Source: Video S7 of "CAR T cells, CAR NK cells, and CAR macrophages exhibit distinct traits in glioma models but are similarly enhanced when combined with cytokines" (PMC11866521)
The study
The authors make mouse and human T cells, natural killer (NK) cells and macrophages express the same chimeric antigen receptor (CAR), based on the receptor NKG2D, by electroporating mRNA, and compare them against glioblastoma models in culture and in mice.

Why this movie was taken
It belongs to a set of live co-culture movies. Mouse GL-261 glioma cells expressing tdTomato (red) were seeded first; primary mouse NK cells, expanded from spleen with IL-15 and electroporated with ZsGreen mRNA (green) plus CAR mRNA, were then added, at 2 effector cells per tumour cell in the matching quantified experiment. Companion movies show mock NK cells, NK cells with a control CAR lacking the CD3ζ signalling domain, and tumour cells alone. Single panel, fluorescence, one image every 10 min; the printed clock runs from 00:20 h to 34:20 h (its zero point is not stated). Scale bar 100 µm.

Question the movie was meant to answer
How do the glioma cells and the CAR NK cells behave together over time, and does the area covered by tumour cells change?

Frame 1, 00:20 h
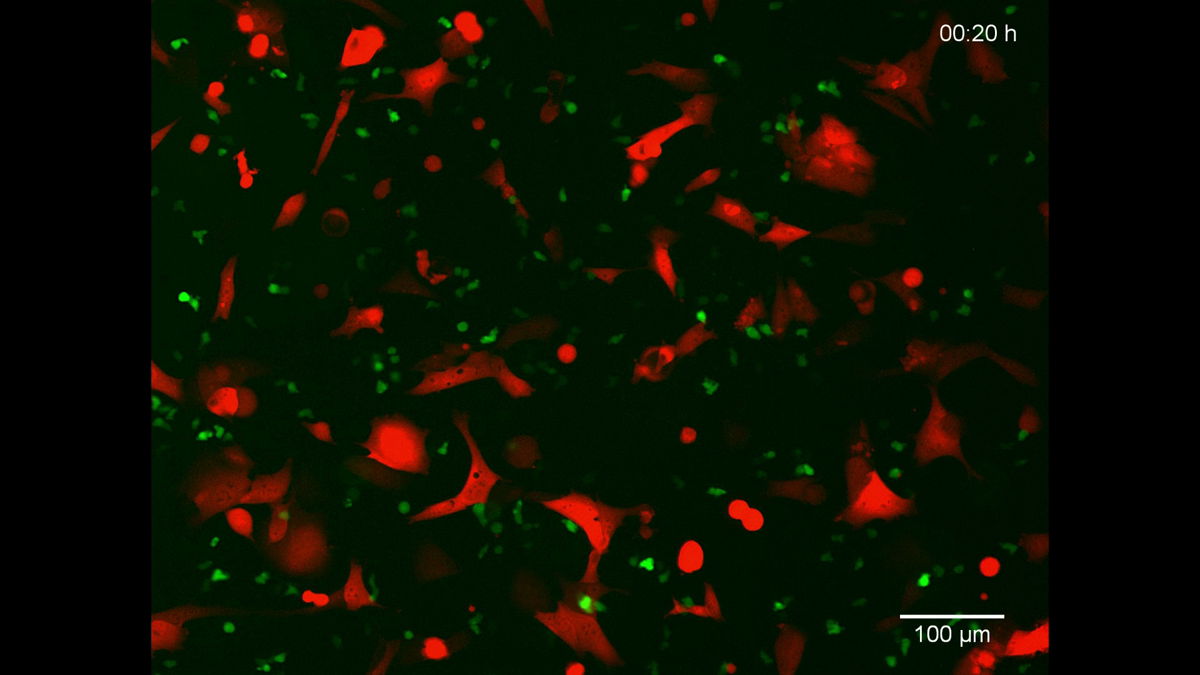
The co-culture pits adherent GL-261 glioma cells, filled with tdTomato, against small motile NK cells carrying ZsGreen and CAR mRNA. NK cells normally crawl over targets and weigh activating against inhibitory signals; when activation wins, they form a synapse and release perforin and granzymes. NKG2D recognises stress-induced ligands such as RAE-1, which other work reports on GL-261. Native mouse NKG2D already signals through DAP10 or DAP12, so the CAR adds a CD3ζ signal to an existing sensor. Because mRNA is not integrated, CAR and ZsGreen should both be transient. The movie asks whether tumour growth or NK killing dominates.

At this point the glioma is a sparse, living layer: many cells are spread, spindle-shaped or branched, with open substrate between them for growth. Others are round and bright; the paired spheres could be a cell finishing division, but rounding also accompanies detachment or death, and one frame cannot separate these. NK cells are dispersed, many irregular in outline as crawling lymphocytes are, and only some touch tumour cells. Their uneven ZsGreen probably reflects unequal mRNA uptake or translation. A few tumour cells already look blebbed or fragmented, some beside NK cells, but the unstated clock zero and baseline death prevent attributing this to killing.

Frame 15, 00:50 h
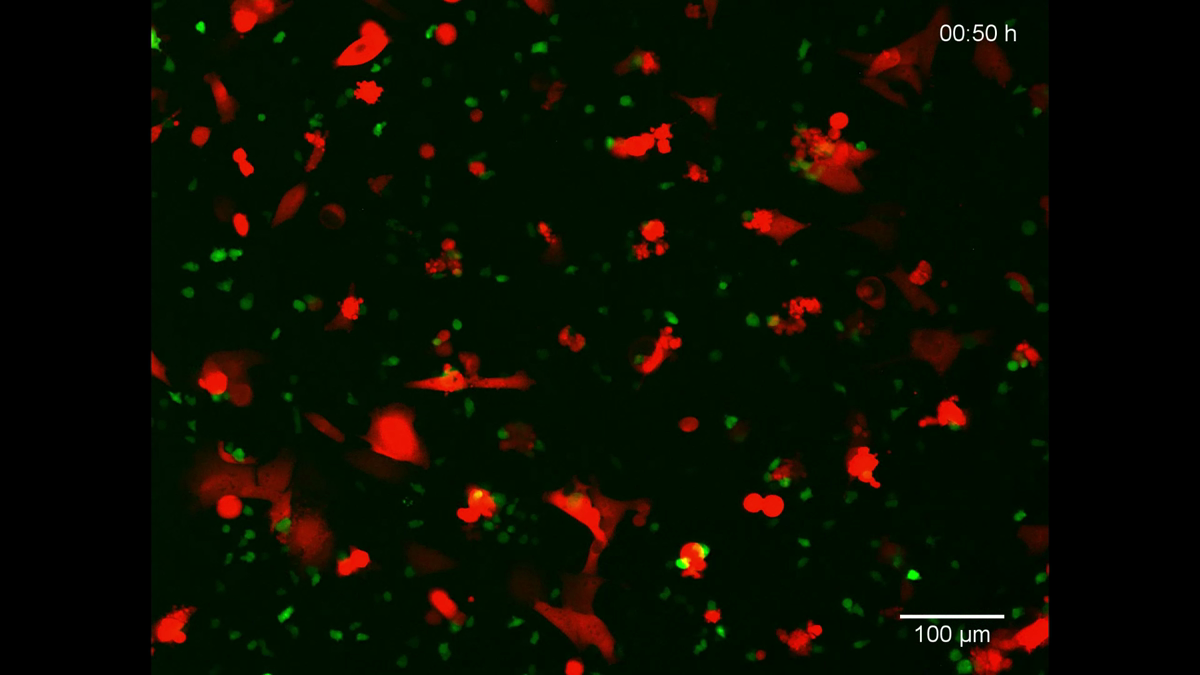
The NK cells are now engaging the glioma layer, and killing is outpacing growth: within 30 min, many spread tumour cells have retracted and broken into blebbed clusters, often with NK cells attached. A branched cell with NK cells at its edge first pulled in its arms, then trailed one thin process, and is now a compact blebbing mass still holding NK cells. A smooth ovoid cell was bubbling by 00:50 with bright NK cells on it.

This speed fits perforin and granzyme delivery better than death-receptor killing, which usually takes longer. Caspase-driven actomyosin contraction probably causes the blebbing. The blebs keep their tdTomato, so the dying cells have not simply burst. Tumour-covered area is already about 16% below its start, mainly because cells contract before debris clears.

Some spread cells with little NK contact persist, which argues against general culture stress, and so does the tumour-only companion movie, which loses only about 5% over the same half hour. The paired spheres remain smooth and unresolved. The companion movie with mock NK cells, whose field holds more NK cells, loses as much area as this one, so the NK cells do not need the CAR for this early collapse and native recognition is probably enough.

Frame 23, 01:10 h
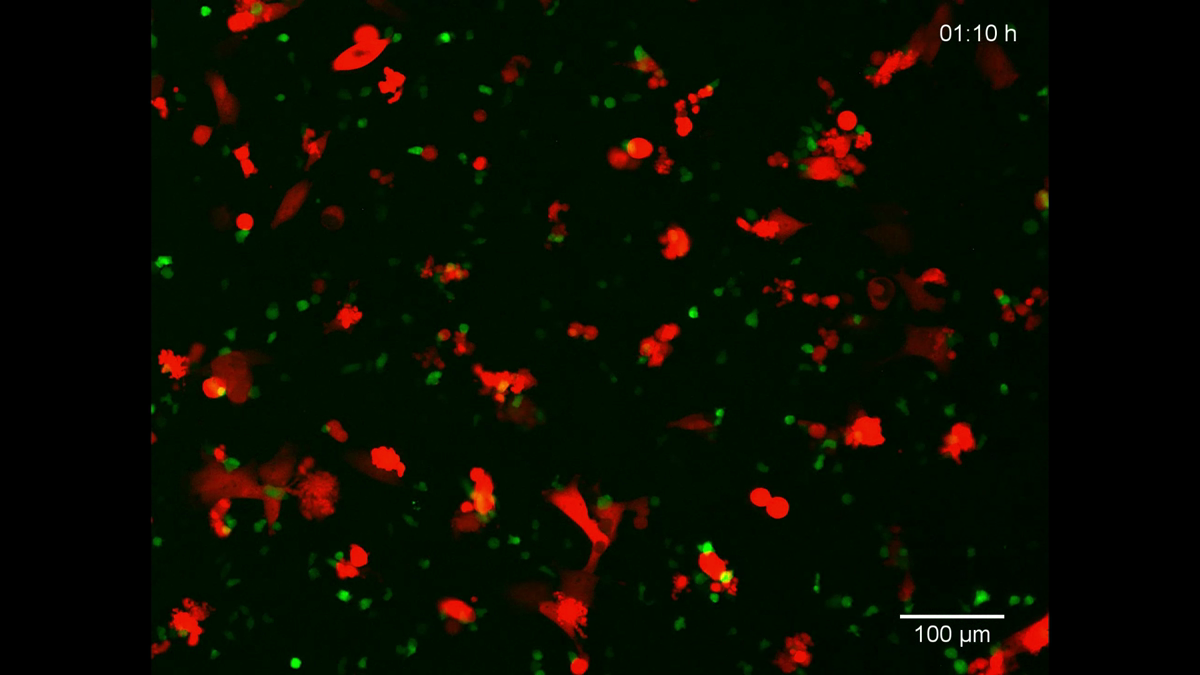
The NK cells are continuing to dismantle the glioma layer, and the collapse of individual cells is now clear. A long spindle cell carrying NK cells first broke into blebs along its still-extended arms, then drew into a compact cluster. The blebs came before full retraction, as expected if cortical contraction starts while adhesions still hold.

Killing is selective even between neighbours. One flat cell, bordered by an NK cell, blebbed from its margin and became a ball of blebs within 20 min, while the adjoining cells stayed spread with an NK cell still at the contact. Local delivery of lytic granules would explain this, though the neighbours may simply be earlier in the process.

A large bright cell collapsed within 10 min with no obvious NK cell attached. This weakens the earlier argument from contact, although a dim or brief contact could be missed. The blebbed bodies still hold tdTomato, so the covered area is shrinking mainly by contraction. The paired spheres remain smooth.

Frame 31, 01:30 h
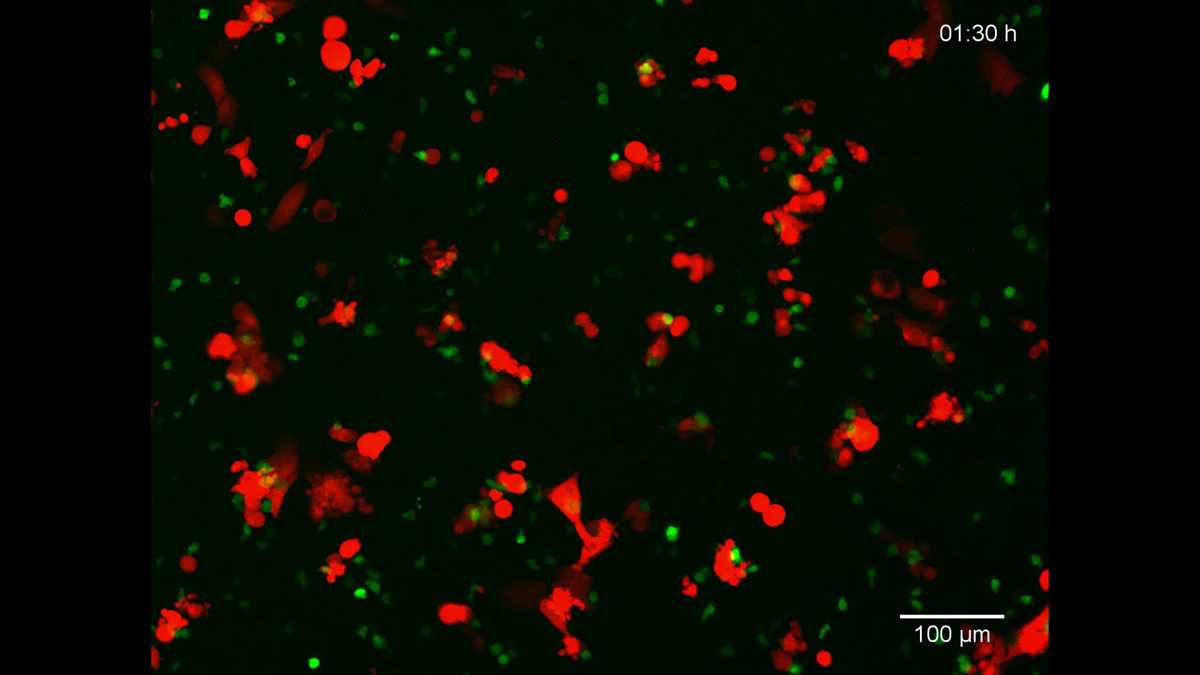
The NK cells are now killing tumour cells that had been spared, which favours the earlier alternative that those neighbours were simply at an earlier stage. The broad flat cell beside the blebbed ball stayed spread at 01:20 while NK cells gathered at its junction. By 01:30 it had collapsed into a thick, lobed cluster with NK cells on it, though an adjoining cell is still partly spread. A quiet period of contact followed by collapse within one 10-min interval is what a threshold would produce: probably granzyme builds up, then caspases fire together. The cluster looks brighter because the same tdTomato is packed into a thicker body.

Cells that died earlier are loosening: the blebbed ball has coarsened and frayed, and other clusters have split into separate round bodies that still hold tdTomato.

One lens-shaped cell instead rounded into a smooth sphere with no obvious NK cell attached, so mitotic rounding or detachment remains possible. A few spindle cells and the paired spheres are little changed.

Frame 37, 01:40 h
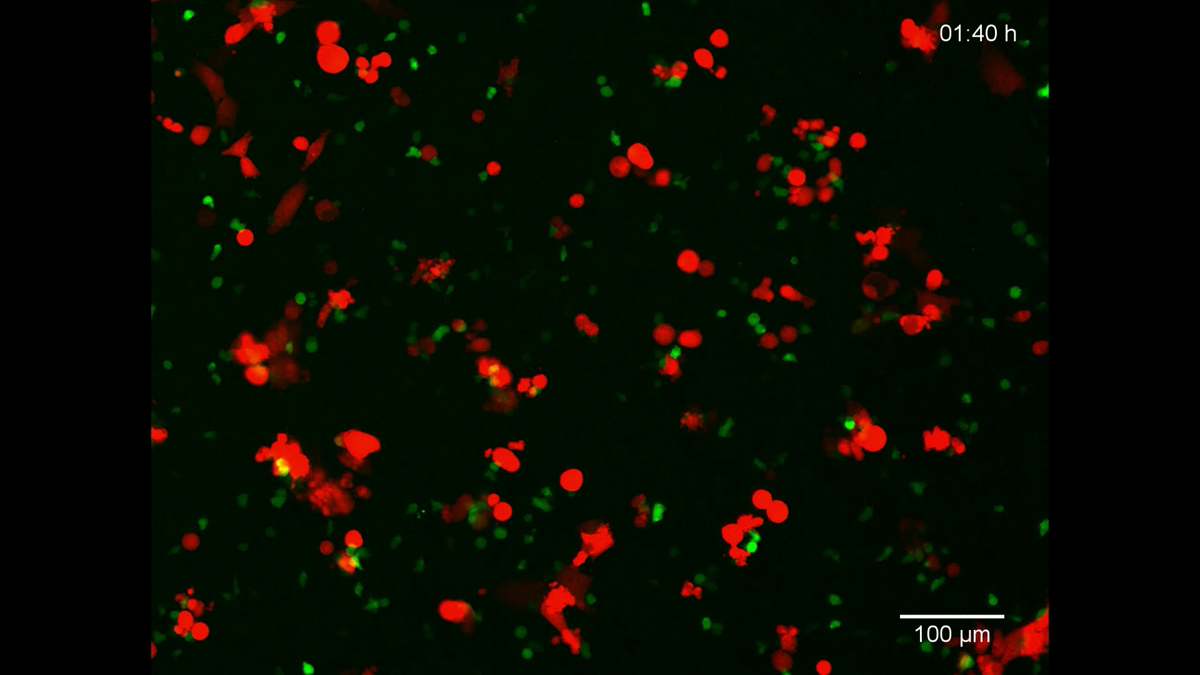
The NK cell attack is still advancing, with late spread cells collapsing and earlier victims losing their hold on the substrate. The remaining flat cell beside the lobed cluster has now drawn into it, with bright NK cells on the mass, so this neighbourhood has fallen one cell after another.

A triangular cell joined to its neighbour by a thin bridge has gone, leaving a smooth tdTomato-filled sphere nearby, probably the same cell after rounding and detaching. Without an obvious NK cell attached, its cause stays open. Its neighbour has contracted too.

Dying cells are also separating and shifting: one clumped group has opened into separate round bodies around NK cells, and a three-lobed body now appears as a smooth sphere beside a smaller one. Bleb fusion or swelling could explain this rounding, but retained tdTomato argues against full lysis.

Several spindle cells with few NK cells nearby remain spread, as would be expected if killing depends on encounters. The paired spheres remain smooth.

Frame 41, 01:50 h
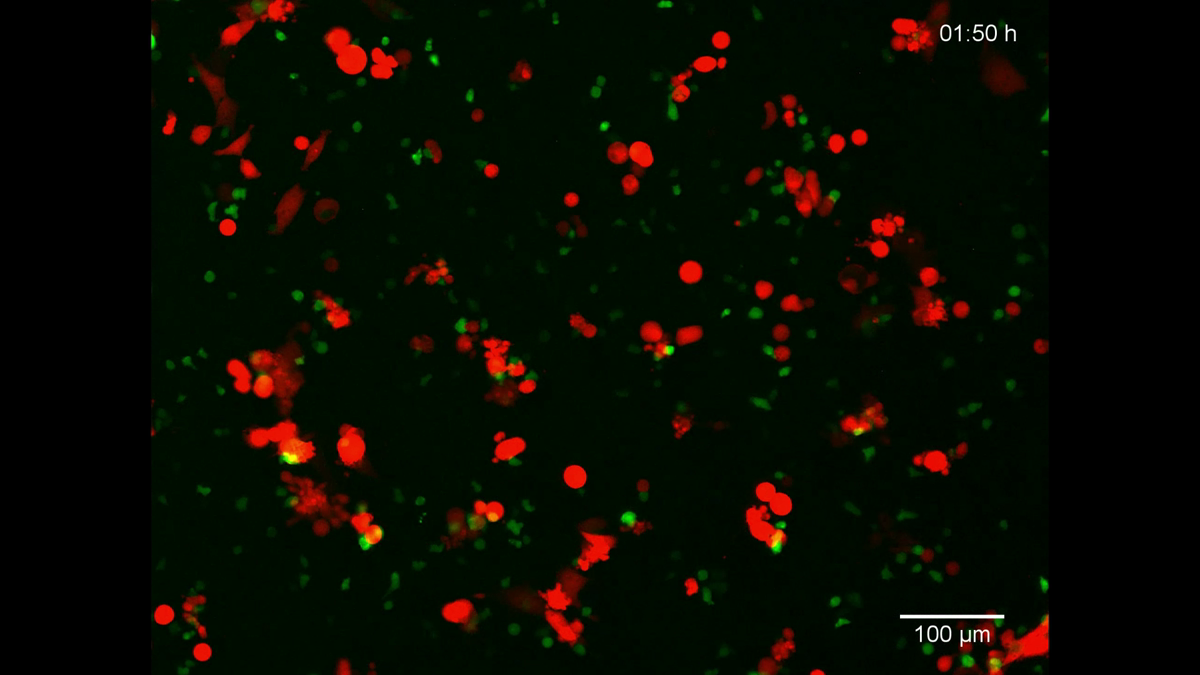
The NK cells are pushing the attack into the last flat cells of each cluster, while killed cells come loose. Beside the three-lobed group on the flank, a dim flat cell that was still fairly smooth has turned granular and blebbed, with a small NK cell at its edge. Nearby, a bright cell with an NK cell on its margin has pulled in its flat skirt and become ovoid, trailing one faint process, so adhesions are probably failing in sequence.

The older blebbed ball has frayed into strands and beads, and the ring of round bodies has rearranged into an elongated clump. A large smooth sphere has vanished from one NK-held group; detachment, drift or breakup could each explain that, so its loss is not proof of lysis.

Contraction still dominates the falling tumour area, because most bodies retain tdTomato. Several spindle cells in one sparse corner stay spread, and other smooth spheres remain unchanged, so the killing is still uneven.

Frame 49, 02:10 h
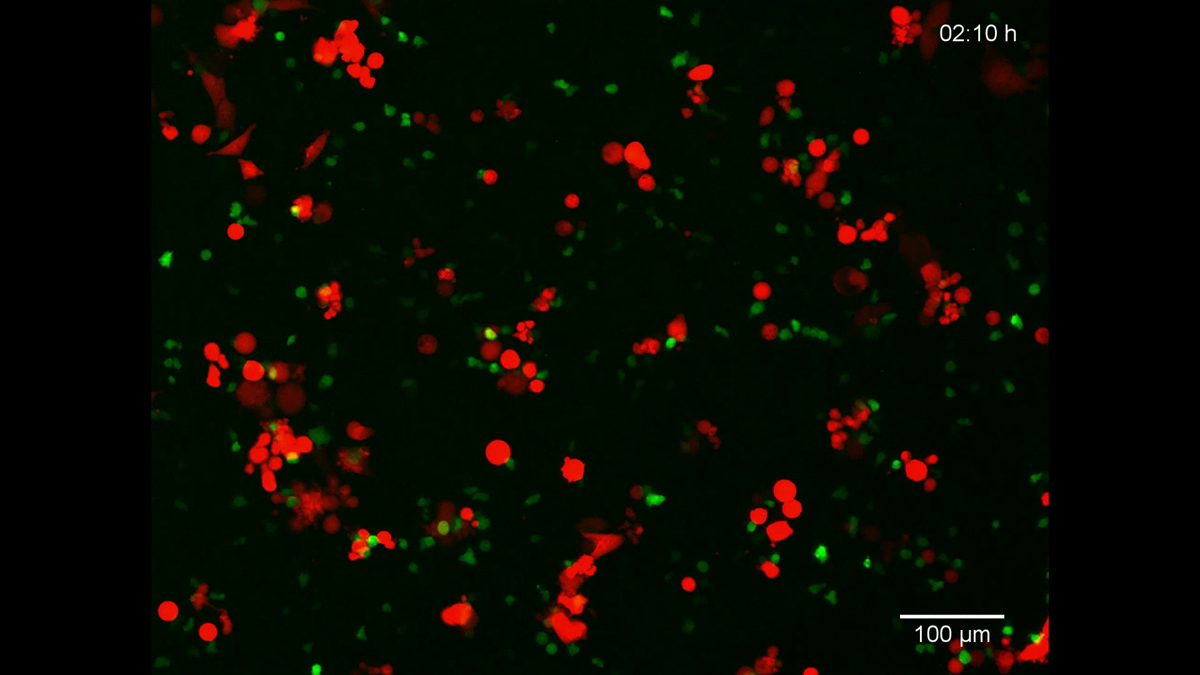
The NK cells are now reaching spared cells, while earlier victims move from contraction into breakup and swelling. A broad spindle cell in the sparse corner collapsed by 02:00 and now carries a bright NK cell, whereas several nearby spindles remain spread. This fits killing limited by encounters.

The dim flat cell on the flank rounded into two large, smooth, faint bodies. Ballooning blebs, probably as ion and water control fails, would explain this; the cell was already dim, so faintness alone does not show leakage. A budded ovoid cell became a smooth, slightly larger sphere with an NK cell attached.

Long-stable spheres are changing too: one has become knobbly, and a large pair has broken into lobes, favouring death over completed division for that pair. An isolated sphere vanished by 02:10, and the bright ovoid cell was replaced by dim granular remains touching an NK cell. Lysis or detachment could explain either loss, so tumour area may now be falling through loss of whole bodies as well as contraction.

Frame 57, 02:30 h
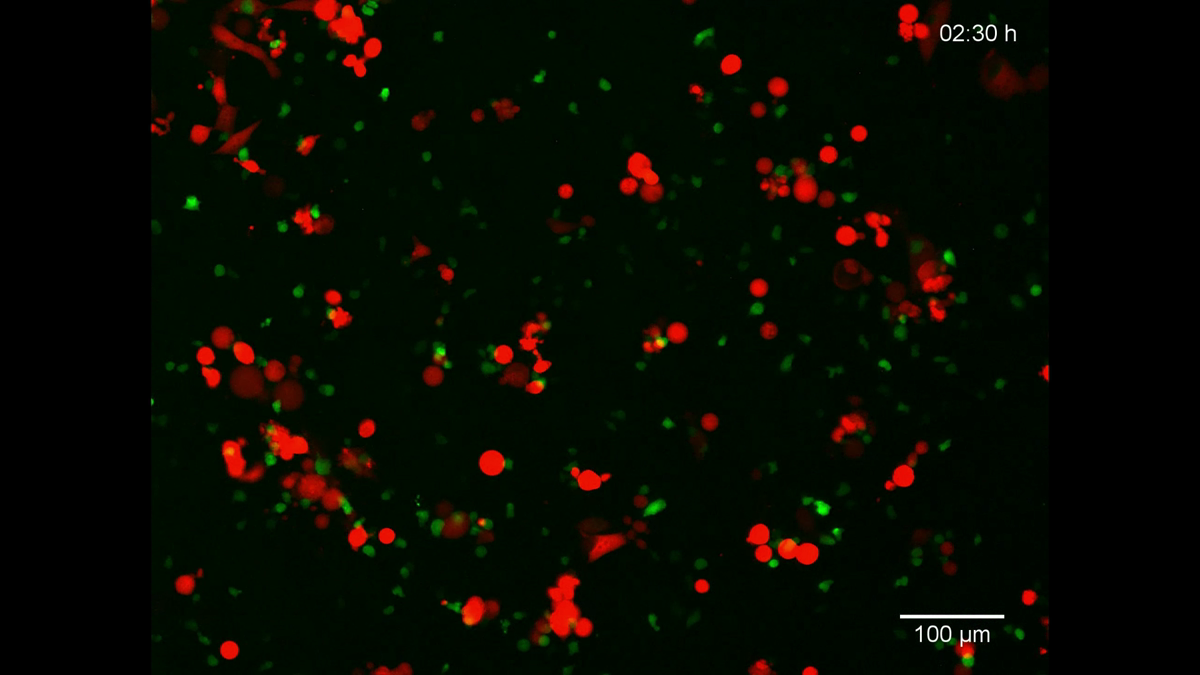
The NK cells are still reaching spared glioma cells, but the main change now is in cells already dying, which are passing from blebbing to smooth, rounded bodies. Swelling and bleb fusion probably drive this. The frayed ball has consolidated into several smooth bodies, a small dim cluster became one sphere by 02:20, and the knobbly sphere is now a smooth body with two large buds. The two ballooned bodies persist, so ballooning has not led quickly to rupture.

One cell tethered by a tapered end, with an NK cell at its base, released and rounded by 02:20; by 02:30 that NK cell, or another, lay on the beaded neighbour. In the sparse corner, another spindle contracted into a compact body, while others stay spread. A triangular cell and its dim flat neighbour also survive beside dead remains, so neighbouring death alone does not kill.

A large spread cell disappeared from the field edge, where contraction out of view or detachment cannot be separated from lysis.

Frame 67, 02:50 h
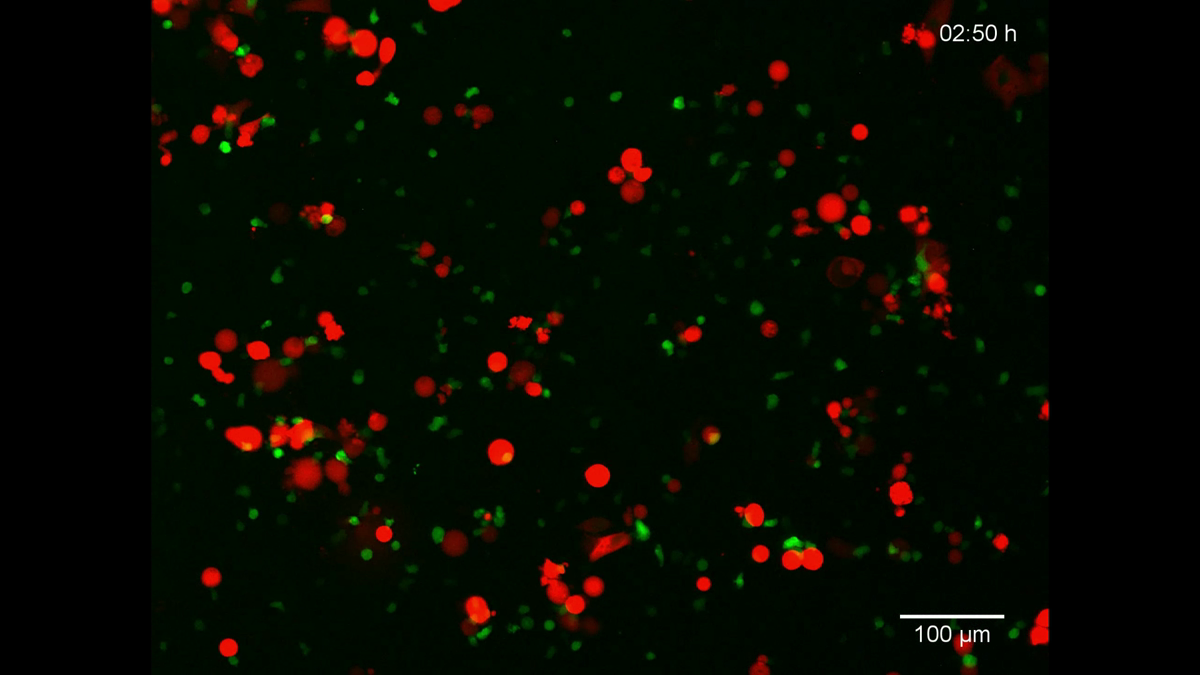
The NK cells' targets have now begun to burst: this interval gives the first direct sign of membrane rupture. One of two neighbouring bright spheres, an NK cell against it at 02:40, is gone by 02:50, replaced by a faint, wide haze of tdTomato with NK cells around it. Drift would not leave such a cloud; soluble tdTomato is probably spreading through a failed membrane. The adjacent sphere is intact, so lysis is cell by cell. Rupture after rounding suits secondary necrosis, though direct perforin damage or lytic death remains possible.

One of the two ballooned bodies has also disappeared; lysis is plausible, but no comparable haze proves it. A budded sphere became smooth by 02:50, again suggesting bleb resorption or swelling.

Meanwhile, NK cells have reached the corner where spindles persisted: most there, including a sharply triangular cell, have contracted or blebbed with NK cells alongside. A few spread cells elsewhere still hold out. Tumour area is therefore falling through both new collapse and rupture.

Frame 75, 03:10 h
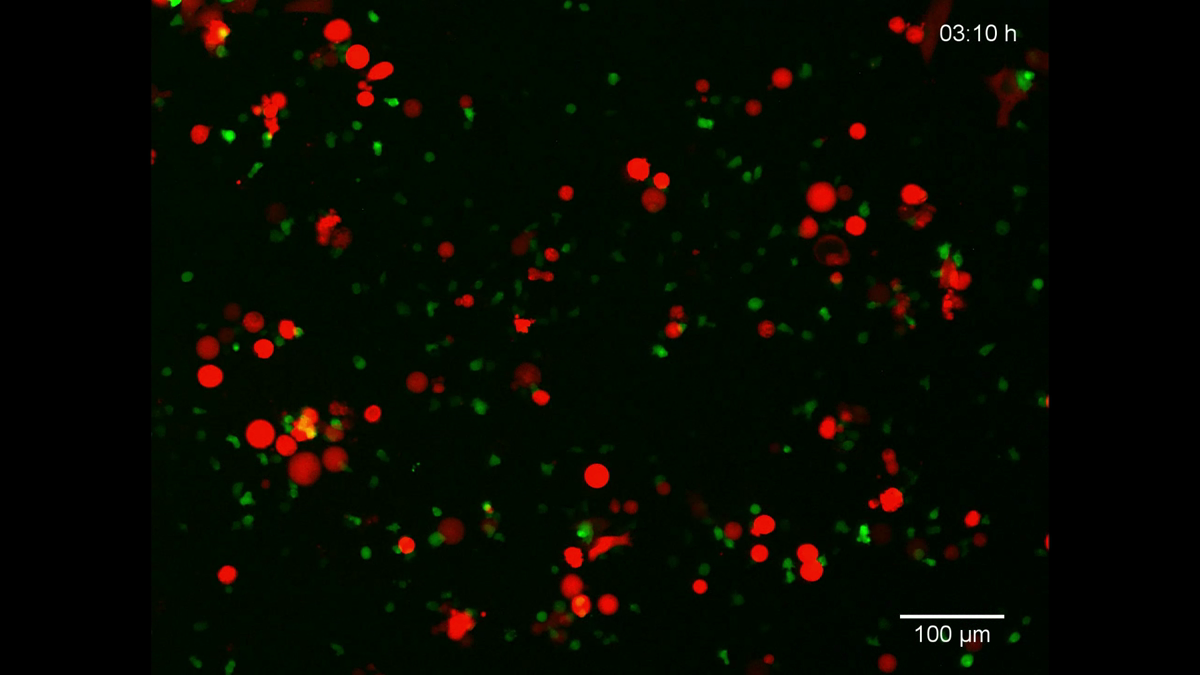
The glioma cells are now mostly passing from blebbed to ballooned and then lost, and the haze from the earlier rupture supports lysis: it was gone by 03:00, while the adjacent intact sphere remained among its NK cells. Released tdTomato therefore disperses within one imaging interval, so the lack of haze after earlier disappearances was weak evidence against lysis. Two spheres with NK cells overlapping them also vanished by 03:10, though detachment remains possible.

Blebs are being lost quickly. A fringed body, its neighbour and a pear-shaped cell all became smooth spheres by 03:00, probably as the cortex fails and water enters. A dim ballooned body shrank, leaving only small faint bodies nearby.

NK cells are crowding onto some already rounded targets, while a partly spread group near the upper flank collapsed into beads. A dim flat cell with a bright NK cell on it remains spread, as does one spindle, so contact still does not mean immediate death.

